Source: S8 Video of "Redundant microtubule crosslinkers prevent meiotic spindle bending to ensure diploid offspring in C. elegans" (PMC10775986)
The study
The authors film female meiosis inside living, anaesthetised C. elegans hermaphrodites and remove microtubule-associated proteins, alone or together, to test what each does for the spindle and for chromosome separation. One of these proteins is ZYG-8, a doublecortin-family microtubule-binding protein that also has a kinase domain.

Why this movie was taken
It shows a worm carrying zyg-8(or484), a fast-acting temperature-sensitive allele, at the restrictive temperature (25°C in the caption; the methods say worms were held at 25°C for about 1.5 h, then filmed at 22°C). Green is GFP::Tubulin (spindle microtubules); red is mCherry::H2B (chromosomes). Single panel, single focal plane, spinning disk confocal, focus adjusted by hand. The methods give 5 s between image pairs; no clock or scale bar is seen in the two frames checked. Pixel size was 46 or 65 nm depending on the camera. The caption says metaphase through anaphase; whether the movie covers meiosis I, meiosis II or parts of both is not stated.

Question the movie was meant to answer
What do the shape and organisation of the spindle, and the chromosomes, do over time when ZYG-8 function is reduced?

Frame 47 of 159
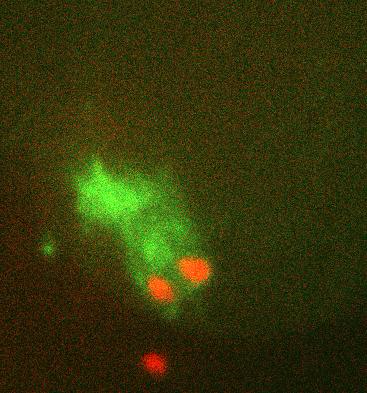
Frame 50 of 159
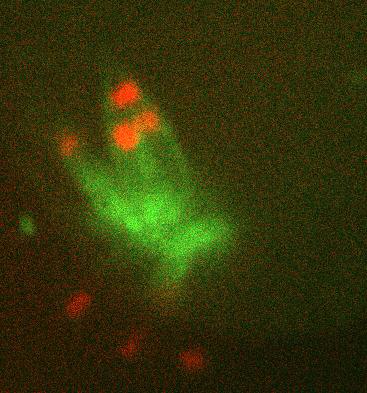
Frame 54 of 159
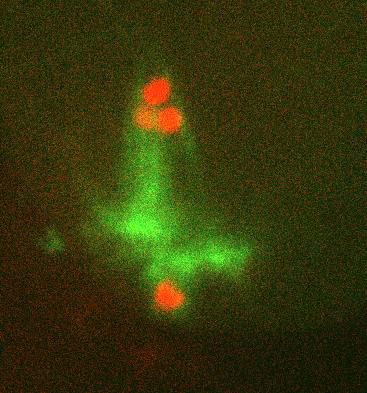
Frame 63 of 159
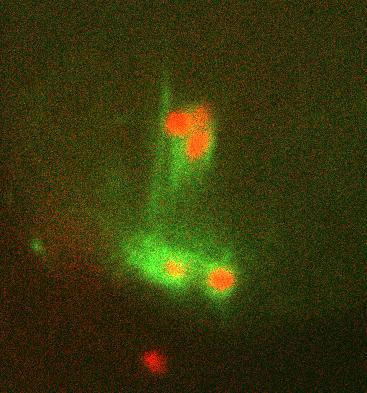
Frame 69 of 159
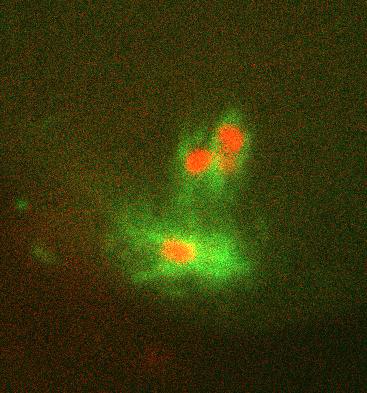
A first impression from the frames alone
Chromosomes are farther apart before anaphase II than at the end of either visible anaphase. Seen in frames: around frames 54-55 the inner group and the cortex-side chromosome are roughly twice as far apart as the two anaphase I sets in frame 1, and clearly farther apart than the anaphase II sets in frames 149-159. Whole chromosomes are therefore carried a distance of anaphase size or more before the visible anaphase. Inference: outward sliding was strong early and later reversed, so the array can over-extend elastically. Known from other work: ZYG-8 loss gives over-long spindles and excess outward force. The single plane gives projected distances only; tilt can shorten the anaphases but cannot lengthen the early span.

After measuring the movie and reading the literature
Worm egg chromosomes scatter widely, then regroup
In one worm egg with weakened ZYG-8, whole chromosomes of the second meiotic division spread about 9 micrometres apart on a broken spindle, further than the chromosome sets get in the filmed parts of either anaphase, and then gathered again before separating two ways.

What could not be tested comes first. The claim concerns one oocyte in one focal plane. It has no pole marker, no motor test, no 3D data and no matched control for a broken second-division spindle. Mechanism is therefore inferred.

The oocyte starts late in its first division. The outer chromosomes leave the plane, six retained chromosomes gather on a new spindle, and polar body chromatin is seen outside the egg by frame 92. In 1 of 1 such excursion the unseparated chromosomes are further apart than the sets in the filmed parts of either anaphase. Group centres are 99 px apart in frame 1 and 188 px in frame 54. Outermost peaks give 120 px and 206 px, so the excess over frame 1 is 1.7-1.9 fold. Late anaphase II sets are 111-128 px apart. Both ends share a frame, so drift or refocusing is not the cause. Frames 1 and 159 are not proven ends of anaphase.

The paper's own still of frame 77 supplies the scale, 46 nm per pixel. The spans become 8.6-9.4 um against 4.5-5.9 um. The anaphase values agree roughly with published meiosis I averages, which makes steep tilt unlikely. The span grows from about 64 px at frame 31 to 206 px at frame 53, then falls to about 70 px by frame 90.

Other movies give 0 of 5. The second zyg-8(or484) movie shows the opposite order, about 95 px before and 123 px in anaphase; S7 and S10 are about equal. None contains a comparable broken second-division spindle, so this narrows the claim to that class without testing it.

The likeliest account is an over-extended, split spindle. Another group found that ZYG-8 loss lengthens and splits oocyte spindles, disperses chromosomes and releases BMK-1-dependent outward force. The tubulin profiles do not decide: frames 48 and 54 look like chromosomes outside a dense centre, frames 44 and 63 like two half-arrays. A reviewer thought a broken spindle looked somewhat monopolar. Elastic reversal is untested; the slow return accompanies compaction of the whole array and could be ordinary shortening before anaphase.

The source paper reports that such spindles break and still make a bipolar anaphase, scores about half of 13 zyg-8(or484) meiosis II spindles as broken, and cites this movie. It does not give the span in the text or figures opened. What remains new is a measurement of how far one broken spindle spread its chromosomes before regrouping them: real, modest, and an extreme of a published phenotype.

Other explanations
1) Chromosomes move outward along monopole-like asters without pole separation. For: dense tubulin centre with chromosomes outside at frames 48 and 54; a reviewer called a broken spindle somewhat monopolar or clustered multipolar. Against: two green masses joined by a thin bridge at 42-46 and a central tubulin dip at 44 and 63. Needs a minus-end marker; cannot be run. About 0.3. 
2) Projection: both anaphases truly longer but tilted. To reach 8.6 um they would have to be tilted by about 58 degrees (4.5 um) and 47-54 degrees (5.1-5.9 um). Against: the values fit the published meiosis I averages, about 2.2 um spindle at anaphase B onset plus about 2.9 um separation. That sum mixes spindle length and chromosome separation and is for meiosis I; no meiosis II curve could be viewed. About 0.05. 
3) Normal prometaphase II scatter. In control S1 the inner chromosomes disperse over about 80 px by eye, less than its own anaphase span, but S1 stops early and its pixel size is not known. About 0.05. 
4) Drift, refocus or splice: excluded as the cause, since both ends are in one frame.

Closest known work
PMC11398696 (opened): same gene and same allele among others. ZYG-8 loss gives longer, bent, multipolar spindles in meiosis I and II, elongation within minutes in 10/10 live metaphase-arrested oocytes, dispersed or misaligned chromosomes, BMK-1-dependent outward force and slower tubulin turnover. What differs: in the parts read, no chromosome span is compared with anaphase, and its unarrested live depletions did not reach anaphase. Left as new: the measured size and reversal of the excursion in one oocyte that goes on to anaphase. PMC10775986 (source, opened): broken spindles recover to a bipolar anaphase. PMC10690225 (not opened): preprint of the first. PMC5614648 (search abstract only): KLP-15/16 loss gives a disorganised array. PMC8963883 (abstract only): dynein removal splays poles. PMC9757581 and PMC9851561 (abstracts only): ZYG-9 loss splits poles.

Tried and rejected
Tilt of both anaphases as the sole cause (unlikely, not excluded: no 3D). Drift, refocus and repeated frames (excluded as the cause). Elastic recoil (unsupported). Automatic spans that included polar body chromatin or background were discarded: main frames 3-13, 64, 92-93; S1 frames 93-101; S6 frame 7. Measurements against the reading: outermost-peak ratio to frame 1 is 1.7, not 2; S9 shows the opposite order; S7 and S10 are about equal; tubulin profiles do not settle between split half-arrays and asters.

